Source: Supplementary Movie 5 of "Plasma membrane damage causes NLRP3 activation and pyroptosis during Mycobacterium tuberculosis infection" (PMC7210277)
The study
The authors infect human monocytes and macrophages with Mycobacterium tuberculosis (Mtb) and use live single-cell imaging and electron microscopy to study inflammasome activation and host cell death.

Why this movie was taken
It is part of a test of how mitochondrial state relates to inflammasome activation. The cells are THP-1 human macrophages without a gene knockdown (a separate movie shows gasdermin D knockdown cells), infected with Mtb H37Rv. Green: ASC-mNeonGreen, a tagged inflammasome adaptor protein whose distribution reports inflammasome assembly. Red: TMRE, a dye that accumulates in mitochondria in proportion to their membrane potential. Blue: Mtb expressing BFP. Single panel, confocal time-lapse, one cell near the centre with parts of neighbours at the edges. The printed clock runs from 0 to 80 min over 81 frames, so about 1 min per frame; 0 min is the start of the clip, and the time since infection is not given. Scale bar 10 µm.

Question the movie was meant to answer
Do the TMRE and ASC signals change in an infected cell over time, and if so, how do any changes relate in timing?

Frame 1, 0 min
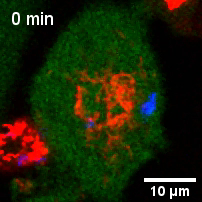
The macrophage at the centre is infected but has not assembled an inflammasome: ASC-mNeonGreen is spread through the cell with no speck, and the mitochondria still hold a membrane potential. From other work, ASC stays soluble until a sensor such as NLRP3 detects damage, for instance potassium loss through a membrane injured by Mtb. It then polymerises within minutes, usually into a single micrometre-sized speck that activates caspase-1, which matures IL-1β and cleaves gasdermin D into pore-forming fragments.

Mitochondria pump protons outward during respiration, and the resulting negative interior retains TMRE. Here TMRE marks a branched, partly tubular network gathered around the cell centre, with finer strands reaching outward, so these organelles are polarised and not broadly fragmented. A compact Mtb cluster about 5 µm long and 2-3 µm wide lies near the cell edge, and a smaller, fainter one sits against the mitochondria; the frame cannot say whether either is in a phagosome or the cytosol. The neighbour, which also carries bacteria, has much stronger TMRE, but dye loading and cell thickness could contribute, so each cell is best judged against its own start.

The test is whether potential falls before, with or after ASC specking, which would constrain whether mitochondrial failure could trigger assembly or follow from it.

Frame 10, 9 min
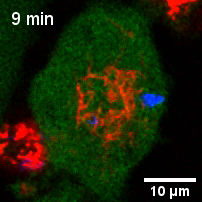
The macrophage is still in its pre-assembly state: ASC-mNeonGreen remains soluble, with no speck anywhere in the imaged plane, and the mitochondria keep their potential. TMRE stays concentrated in the organelles and within about 10% of its starting total, with no lasting spill into the cytosol, so the first nine minutes give a stable baseline for both reporters.

The mitochondria are nonetheless active. The network around the cell centre keeps rearranging, and a thin tubule reaches well toward the periphery by 4 min and is still there, with finer strands beside it, at 8 to 9 min. This is probably motor-driven transport along microtubules, although strands drifting into the focal plane would look similar. Elongated, polarised tubules argue against widespread damage so far.

The large Mtb cluster swings as a unit, mostly between 2 and 4 min, from lying along the cell edge to pointing at it, and then holds that position. The bacteria therefore seem bound together, perhaps corded or in a shared compartment, and are probably turned by cytoskeletal forces. Neither reporter responds visibly to this movement.

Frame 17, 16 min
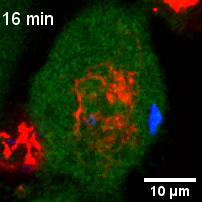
The macrophage has still not assembled an inflammasome, and its mitochondria still hold their potential: ASC-mNeonGreen stays diffuse at 16 min without a speck, and TMRE remains in the organelles.

The mitochondrial network is redistributing rather than failing. On the side facing the large Mtb cluster, part of it gathers into a dense patch while the region below loosens into fainter strands. A thin, curved tubule reaches far toward the periphery by 16 min. Ongoing transport and remodelling, together with movement through the focal plane, could explain these local differences; a general loss of potential should dim the whole network.

The large Mtb cluster holds its orientation until about 11 min, then swings back to lie along the cell edge and shifts roughly 4 µm along it, away from the mitochondria. This turn is probably host-driven, by actin or microtubule motors, since Mtb has no flagella. Its longer outline probably reflects tilting into the plane, as growth is far too slow. The smaller cluster stays among the mitochondria, with no visible local loss of TMRE specific to it.

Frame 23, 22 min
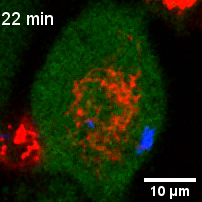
The macrophage remains pre-assembly at 22 min: ASC-mNeonGreen is still diffuse without a speck, and the mitochondria hold TMRE with no sustained overall loss. Neither reporter has yet led the other.

The mitochondria keep remodelling. The dense patch facing the large Mtb cluster opens into a finer mesh, while the long tubule on the opposite side becomes shorter segments and dots. The far-reaching peripheral tubule persists to 21 min, then appears in pieces. Fission could explain these breaks, but so could strands leaving the focal plane; the pieces that remain visible are still polarised.

The large Mtb cluster shifts little until 19 min, then tilts and travels about 5 µm along the cell edge by 22 min. At roughly 1.6 µm/min, this is probably slow, host-driven transport of a bulky cargo. A thin TMRE-positive strand already reaches the end that will lead this movement at 19 min, and TMRE still touches that leading end at 21 to 22 min. The bacteria therefore seem to move onto a mitochondrion lying in their path, though overlap in depth is possible, and no local depolarisation is evident.

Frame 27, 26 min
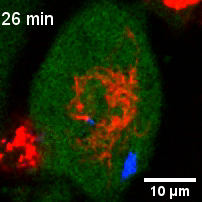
The macrophage has still not assembled an inflammasome at 26 min: ASC-mNeonGreen remains diffuse without a speck, and TMRE stays in a polarised network. The far-reaching tubule that looked broken at 22 min is nearly continuous again within a minute and remains traceable to 26 min. Its gaps therefore probably came from focus rather than lasting fission, although rapid re-fusion is possible.

The large Mtb cluster travels another 6 µm or so along the cell edge, at a fairly steady 1.5 µm/min, consistent with sustained host transport or cytoplasmic flow. A TMRE-positive strand meets its trailing end at 24 min, then stays behind as a curved tubule while the bacteria move on. Any contact was therefore probably transient, and the mitochondrion kept its potential.

Beside the smaller cluster, a mitochondrion becomes a well-defined, strongly TMRE-positive rod touching or overlapping the bacteria from 23 min. Proximity to Mtb thus does not by itself depolarise mitochondria here, at least over minutes.

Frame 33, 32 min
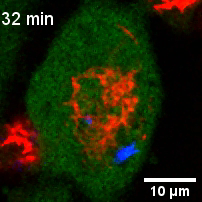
The macrophage remains pre-assembly at 32 min. A compact, strongly ASC-mNeonGreen-positive body about 3 µm across does appear at its far tip at 28 min, but it jumps about 4 µm into the gap beside a neighbour at 29 min and back at 30 min, and is out of view by 31 min. The cell's diffuse ASC pool is not depleted, as it should be if the cell had built its own speck. The body is therefore probably extracellular, perhaps a speck or debris released by a dying neighbour; it lies at the rim of the imaged field, so its source and fate are not shown.

The mitochondria keep their potential and respond to neither the body nor the bacteria. The far-reaching tubule loses one of its two links to the network from 27 min, but a fainter second strand still runs toward its outer segment, which stays TMRE-positive. Fission or focus could explain the lost link. The rod beside the smaller Mtb cluster thins to a faint strand, without wider dimming.

The large cluster reverses, rotating mainly by 29 min and moving about 2.5 µm back toward the mitochondria, as expected from competing motors or shifting cytoplasmic flow.

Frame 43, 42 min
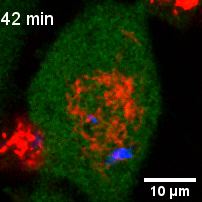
The macrophage still shows no inflammasome at 42 min: ASC-mNeonGreen remains diffuse without a speck. The mitochondria keep their potential. Their dense patches loosen into a finer mesh, mostly from 39 min, and parts look slightly fainter at 42 min, but total TMRE is within about 5% of the minutes before and stays sharply confined to strands. This fits spreading and remodelling better than depolarisation, though only a continued decline would settle it.

The large Mtb cluster turns mainly by 34 min, then drifts only about 1 µm, so its transport has largely stalled. Meanwhile the mitochondrial mesh extends up to it, and TMRE overlaps its inner part from about 35-36 min, with polarised strands reaching past it by 42 min. Contact is probable, although overlap in depth remains possible. A TMRE-positive body also sits against the smaller cluster over much of this period.

The far-reaching tubule's outer segment stays polarised and joined to the network by its faint second strand, which brightens by 42 min. It therefore seems not to have separated, although its other link has not returned.

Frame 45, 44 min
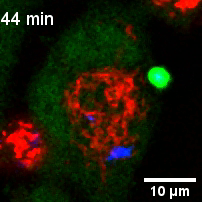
The macrophage has now assembled its inflammasome. ASC-mNeonGreen is still diffuse at 42 min, forms one intense speck about 3 µm wide at the cell margin by 43 min, when the pool has already slipped by roughly 5-20%, and by 44 min the speck has grown while about half of the cytosolic pool is gone, as expected if soluble ASC is drawn into a growing polymer that acts as a sink. Depletion is somewhat deeper beside the speck, but the main contrast is between compartments: two smooth, mitochondria-poor areas curving around the network keep about 80% of their ASC. They are probably lobes of the nucleus, whose pool must exit before it can join. This depletion, absent with the transient body at 28 min, marks the speck as the cell's own. Its apparent 4 µm width is probably inflated by saturation.

The mitochondria remain polarised: TMRE stays confined to a sharp network at full strength, and only the outermost tubule shortens into a compact, still bright knot. Specking therefore precedes any general depolarisation here, which argues against mitochondrial collapse as its trigger, though subtler mitochondrial signals remain possible.

The speck lies about 15 µm from both visible Mtb clusters, so any bacterial damage probably acted through a cell-wide signal, such as potassium loss. Caspase-1 activity and gasdermin pores are not visible here.

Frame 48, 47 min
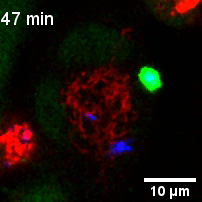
The macrophage's mitochondria begin to lose TMRE a few minutes after the inflammasome assembles. The network stays bright through 45 min, is about 10% weaker at 46 min, then falls to little more than half throughout at 47 min, about 4 min after the speck appeared. The neighbours' mitochondria stay bright, which argues against bleaching, and the strands remain sharp, so focus loss is unlikely. This supports depolarisation following assembly. Gasdermin D pores are a probable link, through ion influx or direct mitochondrial damage, but plasma-membrane depolarisation alone would also reduce TMRE loading. The network is not obviously fragmented.

Soluble ASC keeps draining into the speck, which moves almost 2 µm inward. The cytosol is down to under a tenth of its starting level while the presumed nuclear lobes still hold about a third, so their pool drains more slowly, probably because it must be exported first.

The large Mtb cluster drifts about 1 µm inward and dims by roughly a third while the smaller one does not, so that part of the cell is probably starting to shift in depth. The TMRE loss is not centred on either cluster.

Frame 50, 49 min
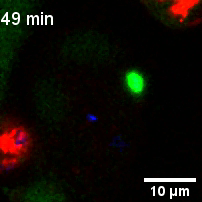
The macrophage's mitochondria now lose their potential almost completely. The TMRE network, dimmed but still sharp at 47 min, gives way across the whole cell to a faint, unstructured haze at 48 min, about 5 min after the speck appeared, and the haze is nearly gone by 49 min. Both Mtb clusters and the speck are still visible at 48 min, and neighbours keep bright TMRE, so focus or bleaching cannot explain the loss. Plasma-membrane depolarisation alone should leave some mitochondrial contrast, so its disappearance favours collapse of the mitochondrial potential itself. The haze is probably dye released into the cytosol, then lost from the cell. Gasdermin D pores are a likely cause, untested in this cell; in mouse macrophages with a related inflammasome pathway, mitochondria lose a similar dye before the cell ruptures, and keep it without gasdermin D (PMC6294780).

Residual ASC in the presumed nucleus fades further, to about a fifth of its start, through continued recruitment or perhaps leakage. At 49 min the speck jumps about 3 µm inward and the large Mtb cluster, dimming since 47 min, almost disappears while the smaller stays bright. Part of the cell has therefore probably shifted in depth, perhaps as it swells or loses cytoskeletal support; bacterial death need not be involved.

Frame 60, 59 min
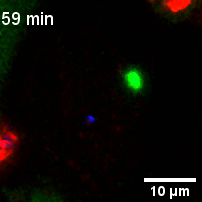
The macrophage now behaves like a dead or dying cell, with both changes sustained. Its mitochondria do not recover: for ten minutes TMRE shows no network, only faint scattered dots that are probably residual dye in depolarised remnants. This persistence argues against a transient dip in potential.

The last soluble ASC disappears from the presumed nucleus, fading steadily from 49 min to near background by about 54-56 min, while neighbours keep their diffuse ASC, which argues against bleaching. Slow nuclear export into the speck could explain this, as could leakage through a ruptured plasma membrane; the movie cannot separate them. The speck itself persists, as expected for a stable polymer.

Transport appears to have stopped: the speck and smaller Mtb cluster each stay within about 0.5 µm. The large cluster leaves view by 50 min, probably by a shift in depth.

The infected neighbour keeps polarised mitochondria while its visible part withdraws about 2-3 µm, so carrying Mtb alone does not cause collapse over this period.

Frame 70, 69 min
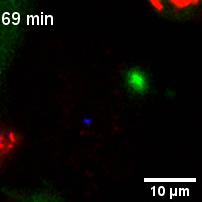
The macrophage remains in its terminal state: 20 minutes after the collapse its mitochondria have not regained potential. TMRE shows only faint dots, several of them holding nearly the same positions, which fits immobile, depolarised remnants better than a living network. No soluble ASC returns to the cytosol or the presumed nucleus.

The ASC speck persists but falls to about half its brightness by 66 min, then partly brightens again from 67 min. A dissolving polymer should release diffuse ASC and would not recover like this, so movement in depth is the likelier explanation. The speck wanders a little over 1 µm and mostly returns, and the smaller Mtb cluster ends within 1 µm of its place, consistent with passive settling rather than motor transport. Faint ASC-positive material appears about 6-7 µm from the speck, most clearly from 66 min; it could be debris or part of another cell.

The infected neighbour's visible mitochondria become sparser and partly dimmer, but retain bright, discrete TMRE-positive rods at 69 min. Withdrawal from the plane could explain this; it does not resemble the central cell's abrupt, complete loss.

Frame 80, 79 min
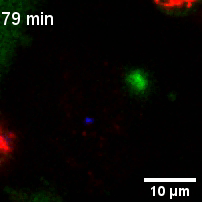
The macrophage stays in its terminal state: 30 minutes after the collapse, no TMRE-positive network has returned and only faint, nearly immobile dots remain. The ASC speck and smaller Mtb cluster each move less than 0.5 µm, so active transport still appears absent. The speck softens slightly, but with no return of diffuse ASC this fits drift in depth better than disassembly. The faint ASC-positive material nearby is now a small round body, briefly joined by a second one at 72 to 74 min; these are probably mobile vesicles or debris of unknown origin.

The infected neighbour's mitochondria again form a compact, bright patch beside its bacteria, which fits movement through the plane as the reason for their sparseness at 69 min. Only a small edge of that cell is still in view, however, so its wider state is not shown.

In this cell, then, the speck came first, and TMRE fell about 4 to 5 min later without recovery. That order fits mitochondrial failure downstream of assembly, but does not prove cause; the gasdermin D knockdown tests whether its pores are the link.

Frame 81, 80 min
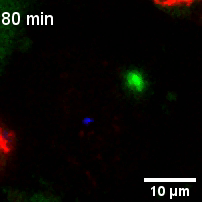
The macrophage does not change state in the final minute: its mitochondria remain without potential, 31 minutes after the collapse, and no soluble ASC returns. The speck, which had softened by 79 min, is brighter and more compact again. This supports my reading that its earlier softening was drift in depth rather than disassembly, because a dissolving polymer would not re-form without a soluble pool to draw on.

The speck, the smaller Mtb cluster and a nearby faint TMRE dot all shift by about 0.5 µm or less in roughly the same direction, as expected if the cell remnant settles passively, not if motors carry each one separately. The neighbours keep bright, polarised mitochondria, including the infected one, so the dye and imaging conditions still report potential at the end of the clip. The central cell's loss is therefore its own, and it lasts to the end of the record.

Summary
This infected macrophage keeps its inflammasome adaptor soluble and its mitochondria polarised for over 40 minutes, then changes state abruptly. From 0 to 42 min, ASC-mNeonGreen stays diffuse while a TMRE-positive network keeps remodelling. The large Mtb cluster travels along the cell edge, probably moved by the host cytoskeleton, and mitochondria meet both clusters without visible local depolarisation. A bright body at 28 to 30 min does not deplete the ASC pool and is probably extracellular.

By 43 min ASC assembles one speck at the cell margin, and by 44 min it has drained about half of the cytosolic pool, as expected of a self-propagating polymer, while two presumed nuclear lobes keep about 80%. TMRE stays at full strength until 45 min, is about 10% weaker at 46 min, falls to little more than half at 47 min, becomes a haze at 48 min and is nearly gone by 49 min. The nuclear ASC fades by 54 to 56 min. To 80 min the speck persists, potential does not return and transport appears stopped, consistent with cell death. From other work, caspase-1 and gasdermin D act downstream of specks; neither is visible here.

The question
Yes, both signals change, and the movie answers the order clearly for this one cell. ASC is diffuse at 42 min and specked at 43 min; TMRE is still bright at 44 and 45 min, falls clearly at 47 min and has collapsed by 48 to 49 min. General mitochondrial depolarisation therefore follows assembly by about 4 to 5 min, and cannot have triggered it here. Neighbours that keep bright TMRE argue against bleaching or dye failure.

Companion movies bear on why. In the gasdermin D knockdown cell, TMRE holds its level for nearly 30 min after the speck, then dips, rebounds and is finally lost only about 75-80 min after it. In a cell given LPS and nigericin, with no bacteria, TMRE collapses about 1.5 min after the speck. This fits gasdermin D as the link from speck to rapid collapse, as in mouse macrophages, where its loss preserves mitochondrial potential after LPS transfection (PMC6294780). These are single cells, and neither the trigger of assembly nor subtler earlier mitochondrial signals are shown. Whether the pores act on mitochondria directly or through the plasma membrane is also open.

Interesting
First, the speck forms about 15 µm from both visible Mtb clusters. Damage may act through a cell-wide signal such as potassium loss rather than local assembly. I am moderately sure of the distance, since bacteria could lie outside the plane. A strong BFP-channel signal fills the speck centre from 44 to 48 min, but it grows with the speck where no bacterium was seen before, and a weaker one appears in the bacteria-free nigericin cell, so bleed-through is likely. Volumetric imaging with a membrane-damage reporter and a potassium sensor would test this.

Second, soluble ASC drains in two phases, with the last pool in a presumed nucleus. In the gasdermin D knockdown, similar round areas lose most of their ASC over about 15-20 min while mitochondria stay polarised, so slow export into the speck can empty them without obvious cell rupture. They empty faster here, so leakage may add to it; in another infected cell, DRAQ7 enters within several minutes of the speck. I am moderately sure; a nuclear marker, a membrane-impermeant dye and an export inhibitor would separate these.

Third, mitochondria probably touch Mtb yet stay polarised, and the part of an infected neighbour in view keeps its potential throughout. Contact or carriage alone may be insufficient, with phagosome damage deciding the outcome. I am moderately sure; correlative electron microscopy and ESX-1-deficient Mtb would test it.

